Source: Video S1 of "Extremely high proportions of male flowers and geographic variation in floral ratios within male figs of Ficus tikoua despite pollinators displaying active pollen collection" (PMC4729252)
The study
The authors survey the number and position of male flowers in male figs of Ficus tikoua, a dioecious prostrate shrub, across populations in southwest China, and examine how its pollinator, an undescribed Ceratosolen wasp, carries pollen. Fig wasps may be passive pollinators, dusted with pollen as they leave, or active ones, which use their forelegs to move pollen from anthers into pockets on the thorax.

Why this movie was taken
To observe directly the behaviour of adult female wasps in their natal fig. Branches with mature male figs were cut at Mianyang (Sichuan Basin) in June 2015; figs were halved and watched under a stereomicroscope (Leica EZ4D) while females were emerging naturally from their galls. Each fertile male flower has two anthers. Single colour view, no stain or fluorescent marker, no experimental treatment. No labels, clock or scale bar are visible in the frames supplied; frame interval and scale are not stated.

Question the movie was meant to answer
What do adult female wasps do inside the mature male fig, and how do they interact with its male flowers, if at all?

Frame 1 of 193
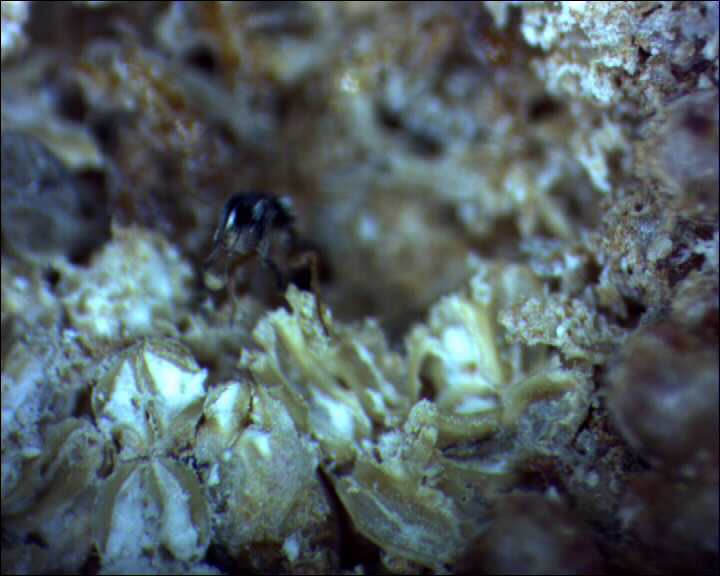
A mature male fig of *Ficus tikoua* is at the stage when its wasps leave and its pollen must leave with them. A fig is a closed inflorescence: in a male tree's figs, pollinator larvae develop in galled ovules while the male flowers mature late, so in figs generally ripe anthers coincide with the emergence of adult females. Mated females then carry pollen to young figs, where those entering female figs can fertilise flowers but those entering male figs lay eggs. The open question is how pollen gets onto this wasp: by passive dusting, or by forelegs that collect it and load thoracic pockets. All described *Ceratosolen* are active pollinators (PMC4256256), so the active mode is expected but still has to be seen.

Here, several male flowers are exposed, with paired, split pale structures that are probably anthers, packed with white material that is most likely pollen. Some appear open along their length, though halving the fig may have torn others. The rounded, dark reddish bodies beside them are probably galls. One dark-bodied wasp stands at the edge of this cluster with a brownish leg on the flower tissue; the dark body fits a female, since male pollinating wasps are typically pale and wingless. She is within reach of pollen, and a pale clump beside one of the appendages below her head may already be pollen or flower debris. A single frame cannot show how it got there, so her presence could still be simple transit.

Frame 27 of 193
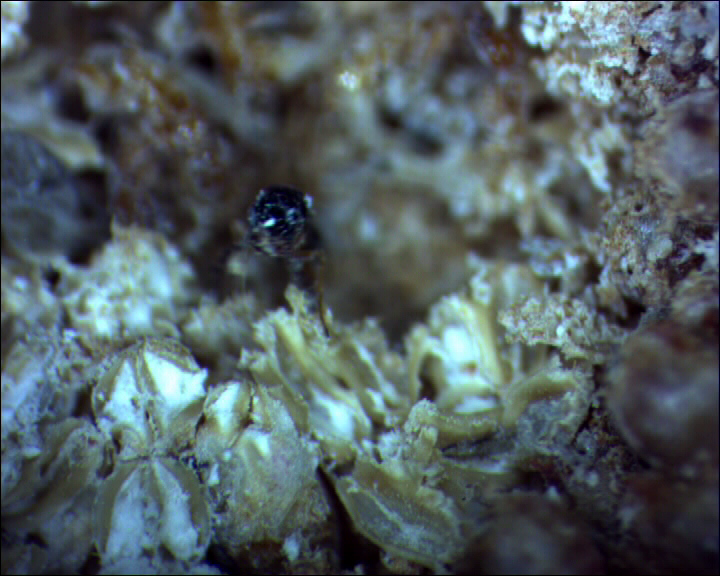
The female is probably inspecting the male flowers rather than walking past them. She stays at the edge of the anther cluster and swings her body round, so that her head comes to face the exposed flowers and the rest of her body lies hidden behind it. One brownish leg remains braced on the flower tissue while the paired dark, segmented antennae reach down on either side of the flower and shift repeatedly, by now blurred by motion. In fig wasps antennae carry touch and chemical receptors, so this could be how she recognises anthers or pollen, though she may equally be testing a route out.

A small pale clump moves with one antenna and stays beside it as that antenna swings, so it is probably pollen or flower debris stuck there, which contact alone could explain. Between the antennae, a thin limb with a brown upper part and a pale lower part, probably a foreleg, hangs toward the flowers and for a moment reaches the flower tissue. No stroke from anther to thorax is visible, so this is compatible with active collection without yet showing it.

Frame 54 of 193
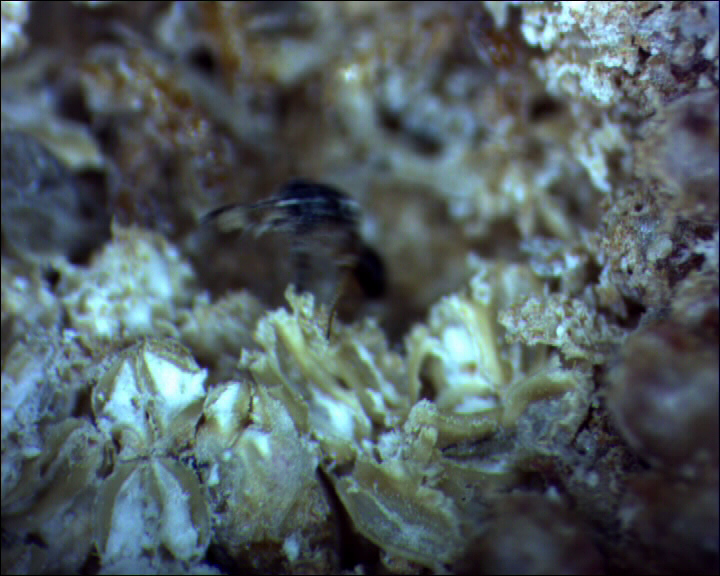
The female keeps her footing on the anther cluster and pivots from facing outward to roughly side-on, so the thorax and the dark hind body come into view behind her head. One brownish leg stays planted on the flower tissue, while one antenna reaches forward and the other points down to the anther tip, in keeping with continued probing. The pale clump still hangs from the forward antenna.

The main new event is limb work between the two antennae. Bright limb ends, probably foreleg tarsi, first appear lifted below her mouthparts, at one point as a clear streak with a fainter one beside it; then a limb blurs into a pale arc, and then a bright end hangs lower, nearer the flowers. The fainter streak suggests that both forelegs may be moving. Raising the forelegs from the anther toward the underside of the body is what active collection would need, but the same motion could clean the limbs or mouthparts. The whole body then blurs in a quick lurch over the planted leg. No transfer into a thoracic pocket can be seen.

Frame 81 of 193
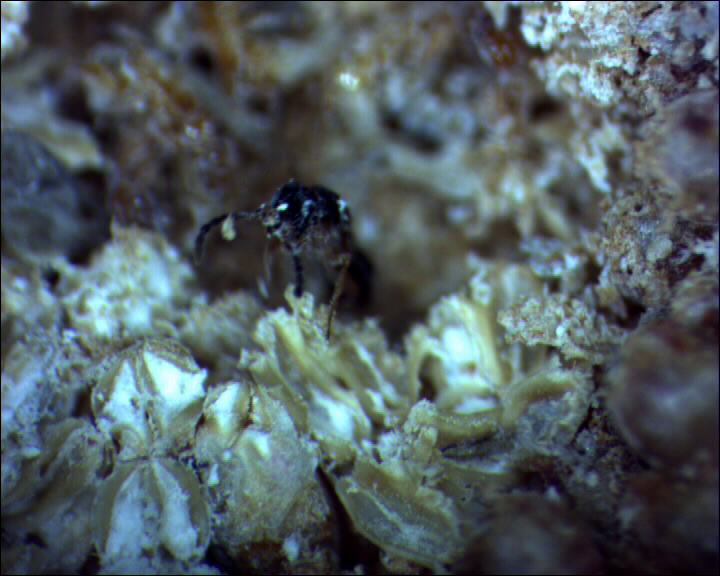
The female stays at one spot and works there, which weakens the idea that she is simply passing through. Her brownish leg remains planted on the same flower tissue, and the downward antenna stays at or just above the anther tip, probably keeping touch or chemical contact with it. Twice her body blurs in a brief jerk, at the start and again midway, and each time she settles back into nearly the same stance.

Beside that antenna, a jointed limb with a brown base and a bright end, almost certainly a foreleg, goes down to the anther's edge, sweeps in a pale arc with the second jerk, hangs, is lifted to just below her mouthparts, and returns to the anther's edge. This down-up-down stroke ends on the anther and is what active gathering of pollen would look like, although the bright end could be the tarsus itself rather than a load.

The raised position leaves grooming of mouthparts or antennae possible, but the clump on the forward antenna stays in place throughout. I still cannot see the limb reach a thoracic pocket, so pollen loading remains unproven.

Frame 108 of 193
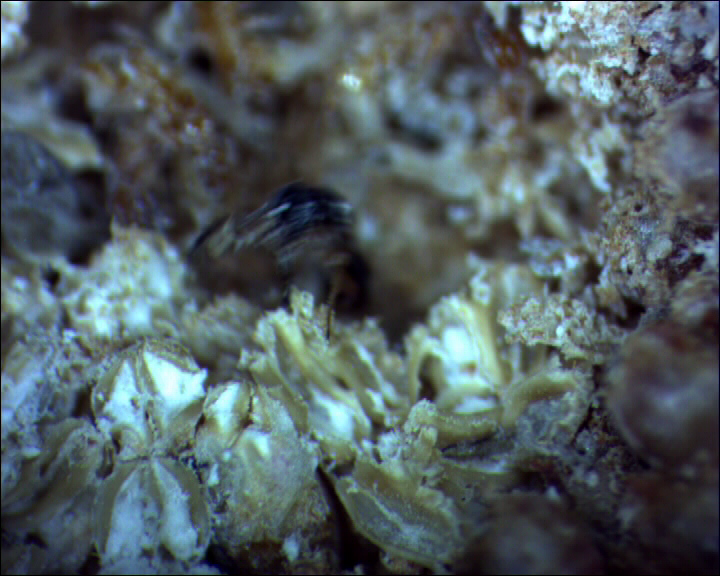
The female alternates bouts of foreleg work with sudden whole-body movements, all from one foothold, so she is still occupied at the anthers rather than leaving. Her probable forelegs first blur into two opposed pale arcs running from below her mouthparts toward the anther, so both appear to sweep together. A bright limb end then hangs, is lifted to just below the mouthparts with a fainter streak beside it, comes down to rest at the anther's edge, and is partly lifted again. A paired, repeated stroke between flower and underside of the body suits pollen collection better than cleaning of one antenna, and the clump on the forward antenna is untouched by it. Rubbing the two forelegs clean remains possible.

Her body holds its stance through these strokes until head, thorax and forward antenna streak together in a fast rocking movement. The brownish leg and the flowers stay sharp, so she is moving her body over planted feet. This could be a push linked to pollen handling, but she might equally be tugging at a caught limb. The sequence of contact, lift and jerk would suit active collection, yet no pollen is visibly carried to the thorax.

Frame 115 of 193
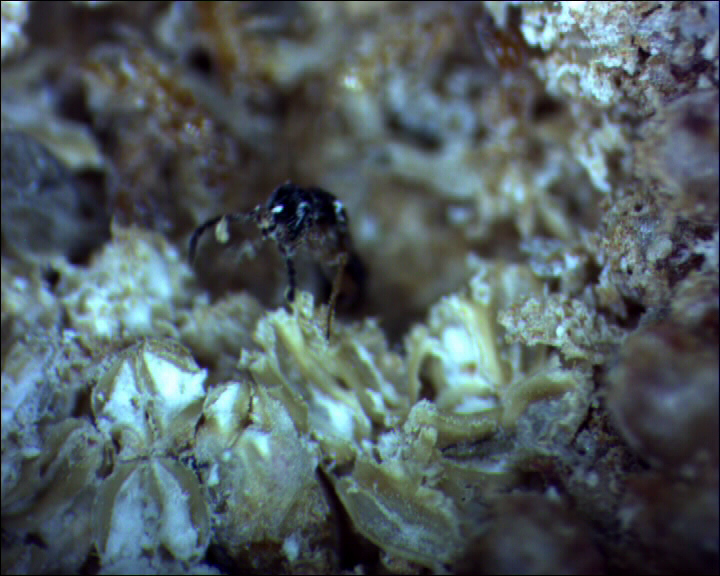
The female goes straight back to foreleg work after her rocking movement, so the jerk looks like part of a repeated routine rather than the start of departure. Her body settles into nearly the same stance, with the brownish leg still planted on the same flower and the downward antenna back at the anther tip. Two pale limbs, probably both forelegs, first sweep low on either side of the space beside that antenna. Soon afterward blurred pale limb ends appear raised below her mouthparts.

This repeats the earlier low-to-raised alternation, which points to a cyclic stroke of both forelegs. It could be scraping or lifting pollen, but also foreleg or mouthpart cleaning; the clump stays on the forward antenna, so that antenna is not being cleared. The free movement of both limbs makes it less likely that she was tugging because a foreleg was caught; another leg could still be held. The raised ends are below her head, not visibly at the thorax, so pocket loading remains unproven.

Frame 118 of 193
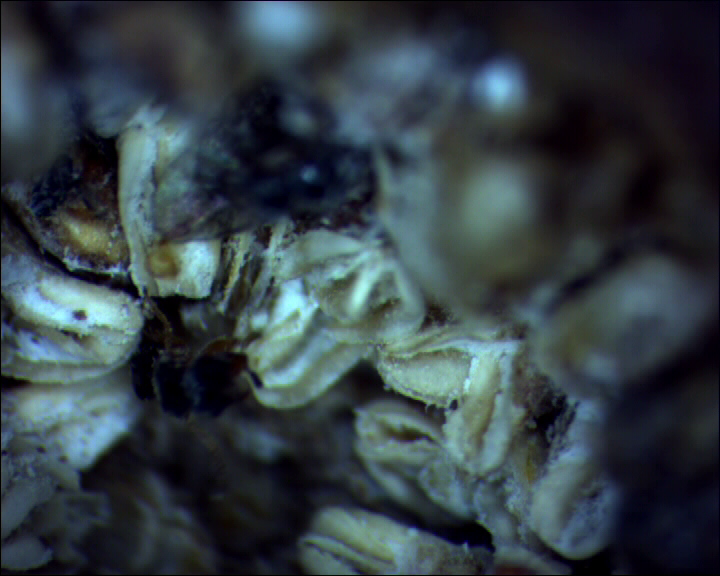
The movie cuts here to another view, probably a different part of the fig or a different fig, so the first female's bout has no visible ending and her departure cannot be inferred. Here a dark-bodied wasp, most likely another adult female, is down among the male flowers, close against the end of a paired, grooved structure that is probably an anther. Its long furrows hold white material, probably pollen, so this anther may already have split open.

A short dark appendage, perhaps an antenna or foreleg, reaches the anther's rim, and thin brownish limbs extend to the other side of her body. The reddish-brown part nearest the flower could be a limb base or part of the head, so I cannot yet say which way she faces.

If she is a second female, close contact with anthers is not peculiar to one individual. She could still be squeezing past, though, and this first view shows neither a foreleg stroke nor pollen entering a thoracic pocket.

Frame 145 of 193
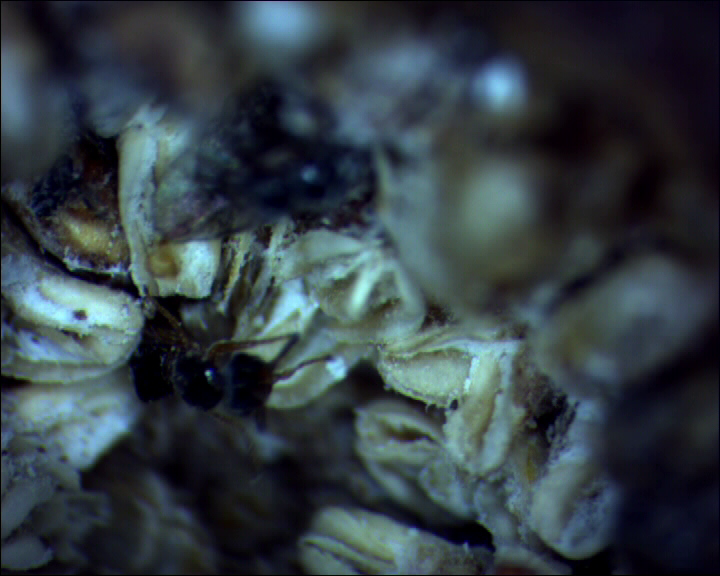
The female works her head and front limbs against the anther, then draws back with a white clump, most likely pollen or pollen-bearing anther tissue. She clearly faces the anther, which settles the orientation I left open: her head leads, with thorax and hind body behind. At first a thin limb from her thorax, probably a foreleg, reaches over her head to the anther while a dark, blunt antenna on a reddish base touches its rim. White flecks then show where the limb tips meet the anther and grow into a bright mass as several tips crowd there. Her body blurs in a quick jerk, and afterward her head stands apart from the thorax, with the clump, about a third as long as her head is wide, at the end of a thin jointed limb.

Contact clearly precedes the clump, so the anther is its probable source. The carrier is thin, brown and dark-tipped like the reaching foreleg. A thick dark antenna, and a second dark appendage on the far side of her head that is probably the other antenna, are seen apart from it. It is therefore more likely her second foreleg than an antenna, which would suit deliberate lifting of pollen, though an antenna is not excluded. By the end, the reaching foreleg meets the clump-free antenna, perhaps to groom it. No transfer to the thoracic pockets is visible, so active loading remains unproven.

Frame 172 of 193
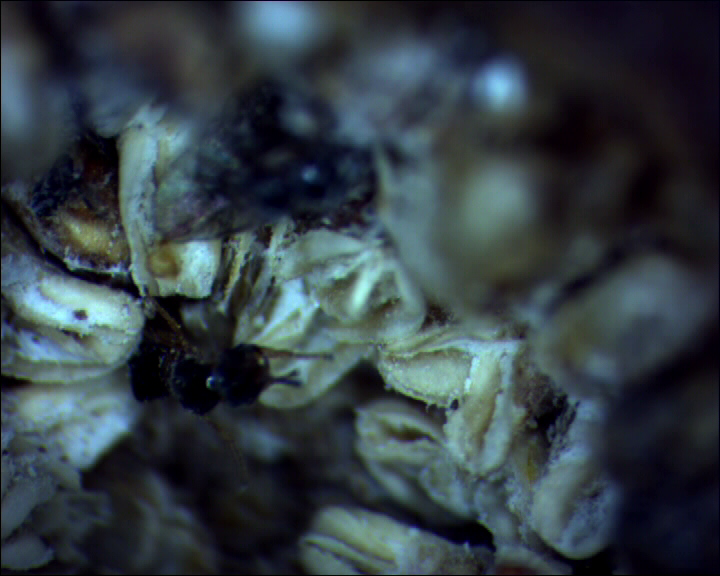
The female pulls the white clump in beneath her head, and her limbs come back without it, before she returns to working at the same anther. The clump first blurs as its carrier, probably a foreleg, is drawn back; then her front appendages are tucked under her head and no clump can be seen; then a dark, blunt antenna points forward again without an obvious load. Afterward two dark appendages, probably antennae, reach toward the anther, close together and then spread at the tips, while the near foreleg stays stretched over it.

Drawing pollen in under the body and coming back empty is what pocket loading would look like from above, since in actively pollinating fig wasps the thoracic pockets are viewed from the underside (PMC13164637). Wiping the clump off on the mouthparts, dropping it, or rubbing it off on the anther could look the same. The decisive place is hidden, so the missing clump neither shows nor rules out loading. She has not left: her hind body stays in place among the flowers.

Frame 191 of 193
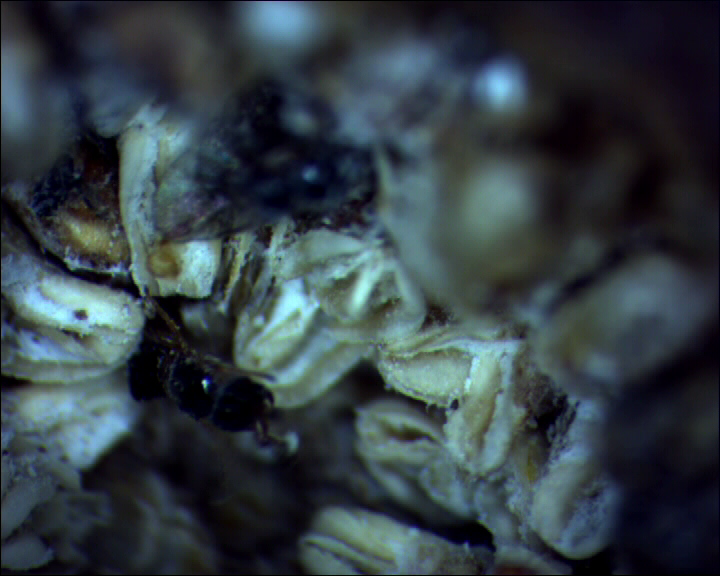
The female turns her head down and away from the anther while her hind body stays put, and white material, most likely pollen, is again on her front appendages. At first a thick dark antenna and a thinner limb or antenna point at the anther. The near foreleg, stretched over the anther until now, is withdrawn and folded back beside the thorax, its tip out of view. Her head then swings off the anther with the dark antenna reaching into the open space, while the same foreleg unfolds past her head and comes to lie at the anther edge again. By the end a thin, elbowed appendage below her head holds a white clump; it could be the other foreleg or an antenna.

The clump may be a fresh one or the earlier one brought back into view from beneath her. A foreleg going from anther to thorax and out again, with white material repeatedly on thin front appendages after anther contact, makes pollen handling more likely than simple transit. Grooming could include the same withdrawal, however, and with the underside of the thorax out of view, pocket loading remains unproven.

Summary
A mature male fig releases pollen and female wasps together, so the flowers depend on departing females to carry pollen to young figs. In this movie two bouts occur at the male flowers; real times are unknown, and each picture is held for three or four frames, so fast strokes are undersampled. In the first (frames 1–117), a female turns toward the anthers, plants a leg on the flower tissue and probes the anther tip with an antenna. From about frame 35 her probable forelegs, at times visibly both, alternate between raised below her mouthparts (42, 73, 92, 115) and low at the anther's edge (58–62, 77, 96–100). Her body jerks over its fixed foothold (54, 65, 108), and a pale clump stays on her other antenna. After the cut at 118, probably another female works head-first at an anther. By 141–145 she holds a white clump, probably pollen, on a thin jointed limb that is more likely a foreleg than an antenna. She draws it in beneath her head (149–153) and her appendages reappear without it. A foreleg later withdraws to beside the thorax (176–183), and white material shows again at 191 as she turns her head away. Both females stay at the flowers while in view. Neither bout shows pocket loading or departure.

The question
The movie answers partly. Adult females linger at male flowers, touch the anthers repeatedly and work there with antennae and probable forelegs (35–117 and 118–193). One female lifts white material off an anther and draws it under her body. Together these favour active handling of pollen over dusting in transit, as expected in *Ceratosolen*, whose described species are all active pollinators (PMC4256256). The decisive step of active collection, forelegs putting pollen into thoracic pockets, is not visible, because the underside of the thorax is hidden and fast strokes blur. Grooming of forelegs, mouthparts or antennae could explain some of the movements. Halving the fig may also have changed access to the anthers.

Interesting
1. The first female's antennal clump survives all her foreleg strokes and is already beside that antenna at frame 1. Her strokes therefore probably serve something other than cleaning that antenna, unless the clump is too sticky to remove. Confidence is moderate. High-speed side views and microscopy of the clump would test this.

2. She jerks her body over planted feet between bouts of limb work, and the second female lurches just before the clump comes away (133–137). Jerks could supply force to free cohesive pollen, or help free a limb. Confidence is moderate for the movement, low for its purpose. Compare jerk rates at full, emptied and pollen-free anthers.

3. The second female's clump goes under her head and her limbs come back clean within a few pictures. This could be loading, grooming or loss. Confidence is moderate for the sequence, low for its meaning. Film from below through glass, and count pollen in the pockets of females stopped before and after such a stroke.

4. Antennae touch or point toward anthers in both bouts, so females may sense pollen before or during handling. Confidence is moderate for probing, low for its sensory role. Offer washed, scented or dummy anthers, block the antennal tips, and then count pollen in the pockets.

